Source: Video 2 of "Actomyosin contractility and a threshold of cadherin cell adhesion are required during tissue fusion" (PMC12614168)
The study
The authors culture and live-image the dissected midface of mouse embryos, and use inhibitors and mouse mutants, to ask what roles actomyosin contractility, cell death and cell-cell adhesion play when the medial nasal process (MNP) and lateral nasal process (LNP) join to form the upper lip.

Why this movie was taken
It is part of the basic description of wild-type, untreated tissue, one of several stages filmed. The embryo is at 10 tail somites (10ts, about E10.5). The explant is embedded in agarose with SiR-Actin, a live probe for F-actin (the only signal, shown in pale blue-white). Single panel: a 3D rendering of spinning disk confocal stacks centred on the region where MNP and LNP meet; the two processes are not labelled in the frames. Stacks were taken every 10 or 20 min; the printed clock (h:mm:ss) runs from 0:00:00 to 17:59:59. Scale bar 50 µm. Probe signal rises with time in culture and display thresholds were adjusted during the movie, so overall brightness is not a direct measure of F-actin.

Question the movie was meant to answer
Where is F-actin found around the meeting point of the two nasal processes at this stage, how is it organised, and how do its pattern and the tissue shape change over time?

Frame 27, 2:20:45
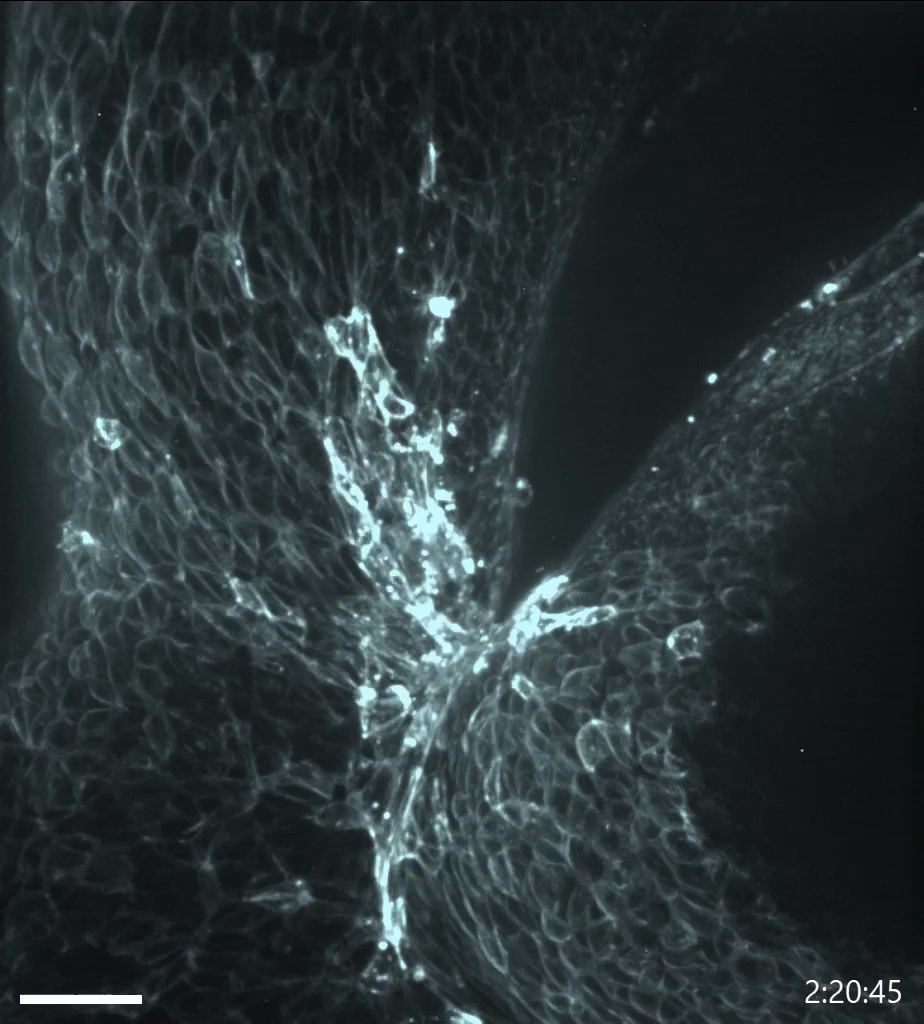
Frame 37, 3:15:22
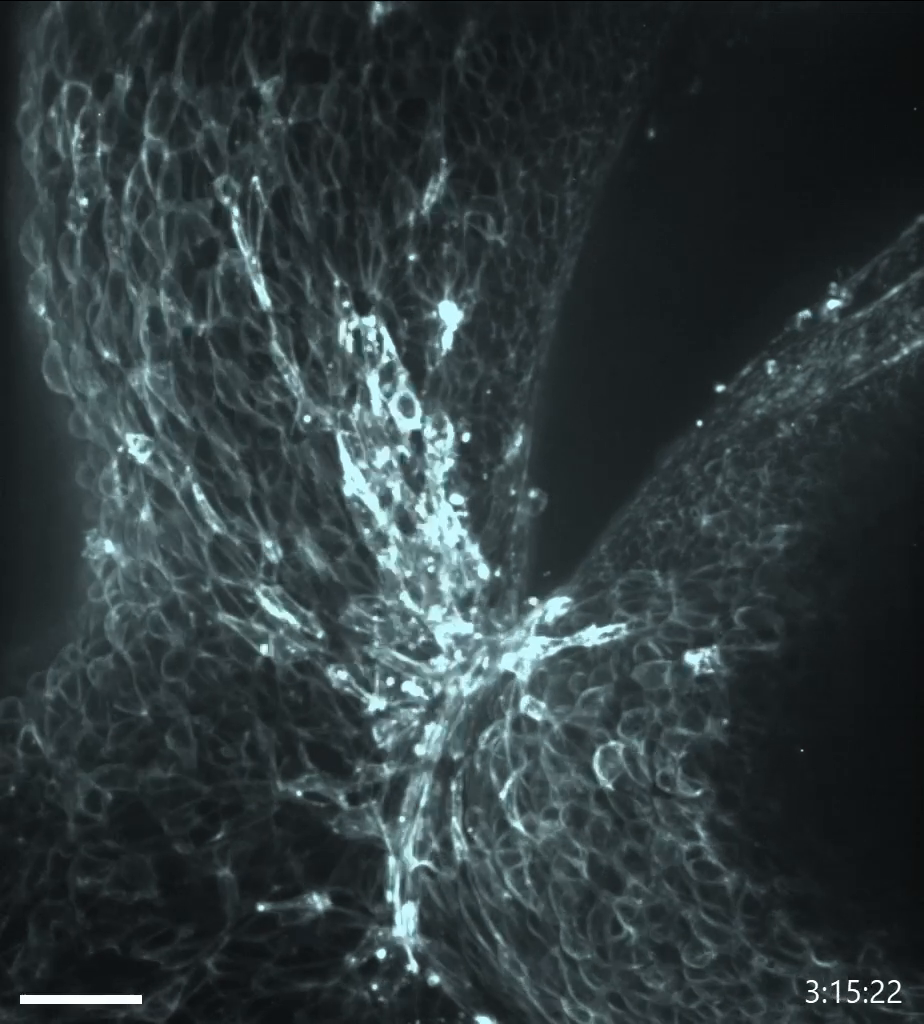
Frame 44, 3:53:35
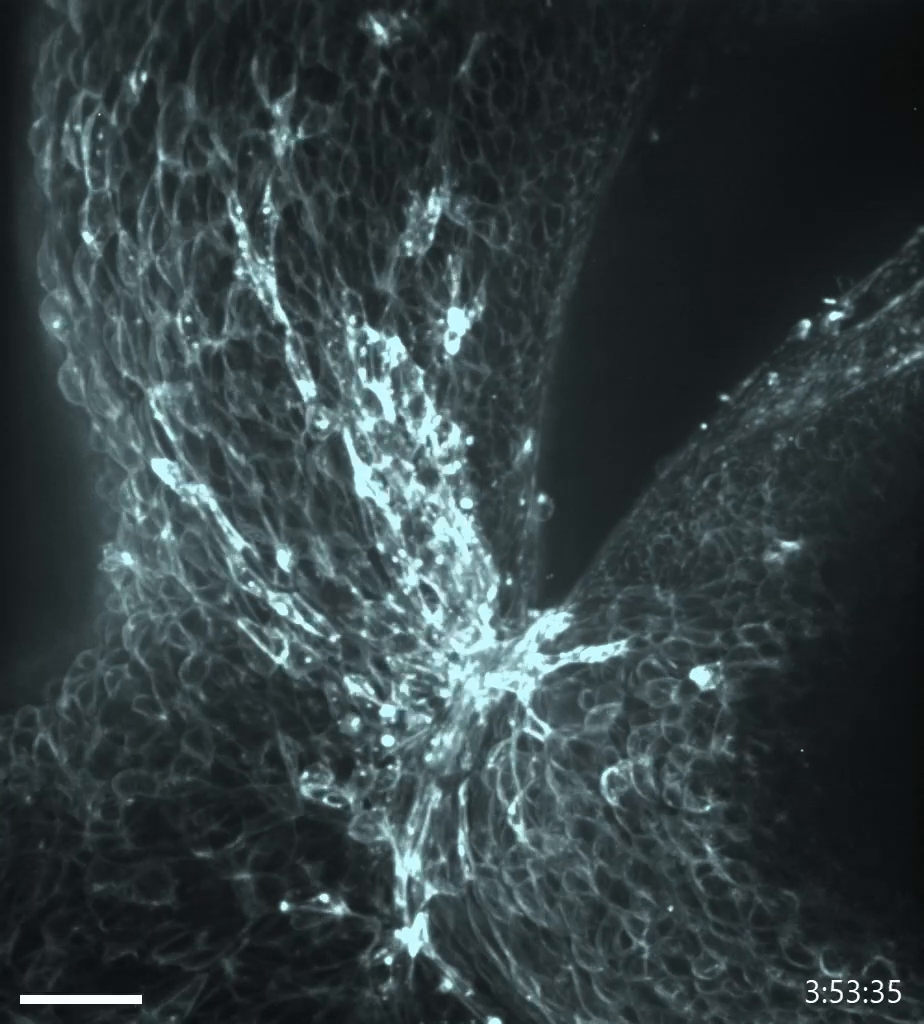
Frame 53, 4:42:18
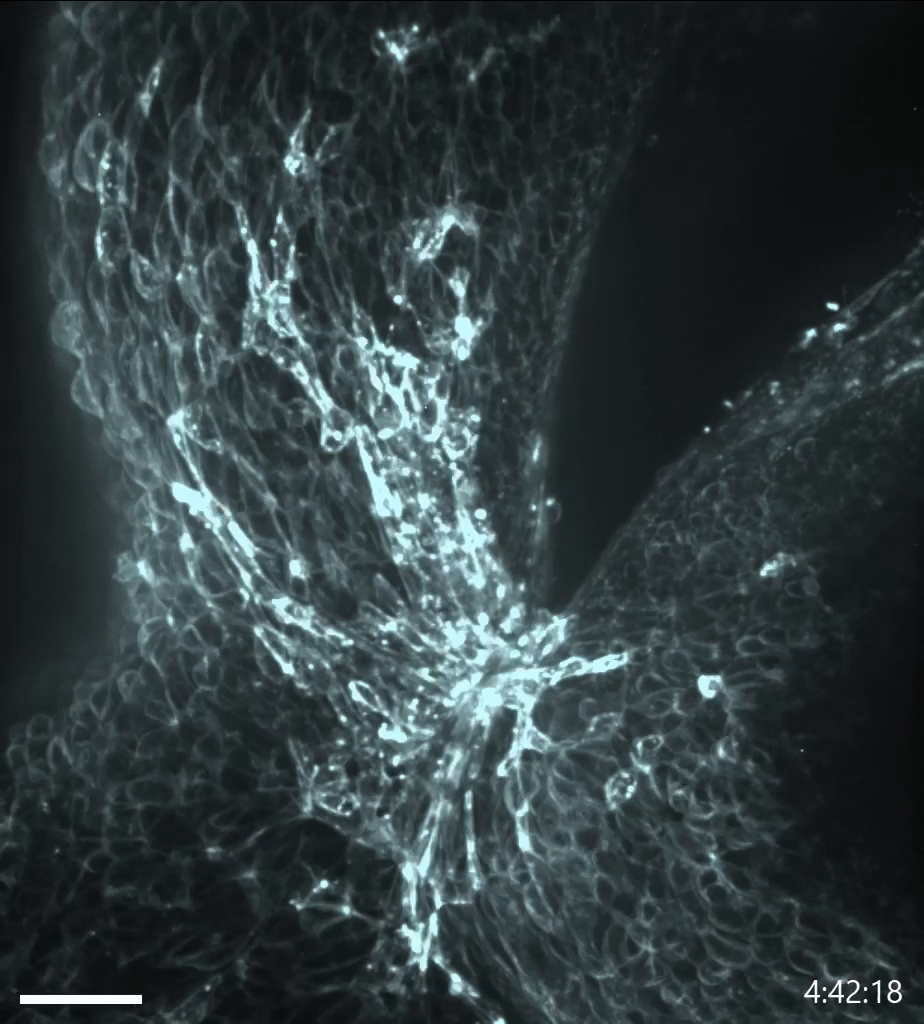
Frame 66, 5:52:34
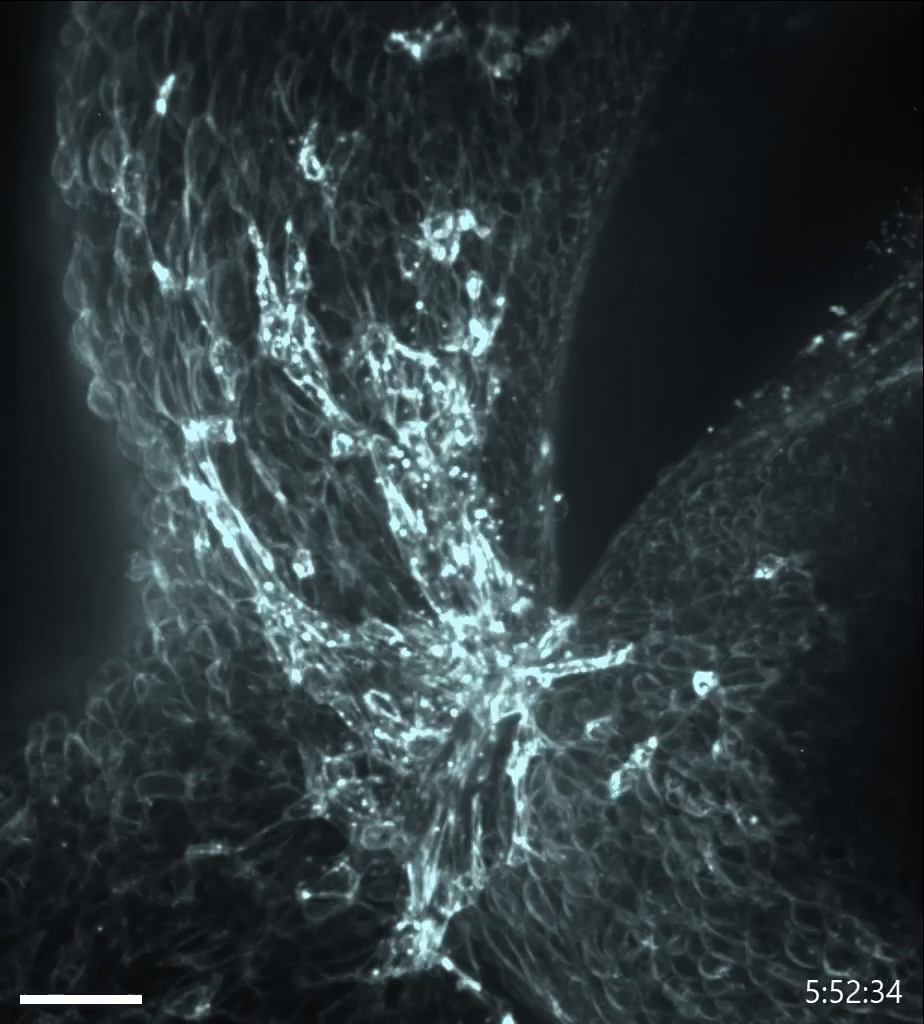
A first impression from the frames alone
Actin enrichment, then fragmentation, spreads outward from the seam through successive cell files. Frames: an actin-rich border forms beside the column by about 2:20. The inner chain follows by about 3:15 and the outer file becomes continuous by about 3:53. Breakup follows the same order: column cells by 5:31, inner chain mostly after 8:24, outer cable from about 11:56. Late in the movie, slender actin-rich strands also appear farther out on the flank. Inference: cells may pass through a common programme of recruitment, consolidation and blebbing, triggered in sequence by load from an already contracted file, by a diffusing signal, or by a pre-patterned competence. An ordered wave would be more than scattered cell death. With a single explant, the order could be coincidence or could reflect gradual probe access.

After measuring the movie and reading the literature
Separate actin cables start together, not in sequence
In one mouse embryo's forming lip, actin lit up first at the joining line, but the cables farther out then started at about the same time from separate places and only one of two outer cable stretches broke up late, so an ordered outward wave from file to file is not supported.

What could not be tested comes first: there is no second untreated 10ts movie, no death marker, no genetic actin reporter and no cut of a file, and the body counts use one detector setting. Everything below is one explant with two detached files, the outer one measured in two stretches.

During lip formation the lateral nasal epithelium builds multicellular actin cables near its junction with the medial process. The first reader saw an outward wave: successive files accumulate actin and fragment in the same order. I registered about 109 unique stacks and timed each file.

The start of the story stands. The seam column is bright and beaded from the first frame and its border half-rises at 1.35 h, before either detached file. Over the first 50 µm or so, onset does come later with distance. Beyond that the order is lost. Half-rise is 2.89 and 3.35 h in the two outer stretches and 3.89 h in the inner chain; both outer medians are earlier, with overlapping ranges. By about 2 h seeds of both files are visible, and each lengthens along its own axis. Kymographs show bands coming on together, and the field between never becomes enriched.

Breakup is mixed. Bodies rise in the inner chain and the lower outer stretch together (5.34 and 5.25 h). The upper outer stretch does break up late, after about 14 h, as the first reader said, though clipping in that thick cable may hide bodies. One late stretch of two is not an ordered programme.

None of five other movies visibly shows the sequence. In the four measured, onset correlates weakly but positively with distance (0.07-0.25; main 0.14), lowest under blebbistatin. That would fit contractility-dependent spread, but each is one explant of another stage or treatment.

Probe loading limits exact times: intensity nearly doubles while the files appear and thresholds were adjusted. The files themselves are real, since neighbouring tissue stays at contrast 16 against 65-81.

The paper already reports what survives: seam enrichment, lateral expansion in multicellular cables, its dependence on contractility, and death coinciding with high F-actin (Fig. 1D). It does not time single files in the text and figures I opened. What is left, separate seeding and unequal durability, is a one-explant suggestion whose cause is untested. The ordered wave is not supported; interest is low.

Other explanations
1. Ordered outward relay between files by load, signal or timed competence (first reader). For: column then border first; onset rises over the first 50 µm; upper outer stretch breaks up late; lowest correlation under blebbistatin. Against: outer file not later than inner, skipped gap, no oblique front between files, lower outer stretch breaks up with the inner chain. About 0.12 for the ordered form. Mechanism untested.

2. Probe loading and display changes set the apparent sequence. For: signal rises and thresholds were adjusted (Methods); median intensity rises in the same hours; SiR-actin takes 5-7 h to reach about 100 µm deep in chick. Against: the gap field reaches only 16 contrast while files reach 65-81, and gap and flank ROIs half-rise earlier (1.89 and 0.9 h) than the files, so loading alone does not give the files. About 0.08 as the main cause; about 0.5 as a contributor to exact times.

3. Late breakup from culture stress or probe toxicity. For: 0.5 µM probe; 240-250 nM gave malformations in chick and 50 nM did not. Against: bodies present at t=0 and caspase-positive cells in fixed embryos (Fig. 3). About 0.35 as a contributor; untested.

4. Scattered death without order, independent of actin files. For: breakup order is mixed. Against: bodies are dense in files (15-20 per 1e4 px) and rare in the gap (0.2-4), though the detector needs actin signal, which biases this comparison. About 0.15.

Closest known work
Nearest, opened: PMC12614168 (source). Same: seam enrichment, lateral expansion in multicellular cables, dependence on contractility, death coinciding with high actin. Left as new: only the timing detail in one explant (separate files start without detectable delay; breakup order mixed).
PMC9188751 (opened by passages; secondary palate): actomyosin-rich epithelial trails, apoptosis perhaps a consequence of contractility; different tissue; no ordered wave in the passages read.
PMC8303455 (opened by passages): SiR-actin uptake and overdose in chick; bears on the probe rivals only.
PMC4388528 and PMC11001887 (search openings only, not opened): palate convergence and extrusion; fly epithelial expansion wave.

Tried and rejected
Kymographs on three transects: no moving front between files. Frame-normalising by a field percentile failed because the reference was near zero; the ratio to the gap field replaced it, but that ratio falls for the column as the gap brightens. Blob/ridge fraction hardly separated files (0.04-0.12), so round-body peak counts were used, at one detector setting. First Hessian script failed and was rewritten. Pixel onset against distance was weakly positive in every movie measured and mixes loading with seed proximity. ROIs were hand-drawn; varying width and percentile left the inner chain's median latest but with overlapping ranges.

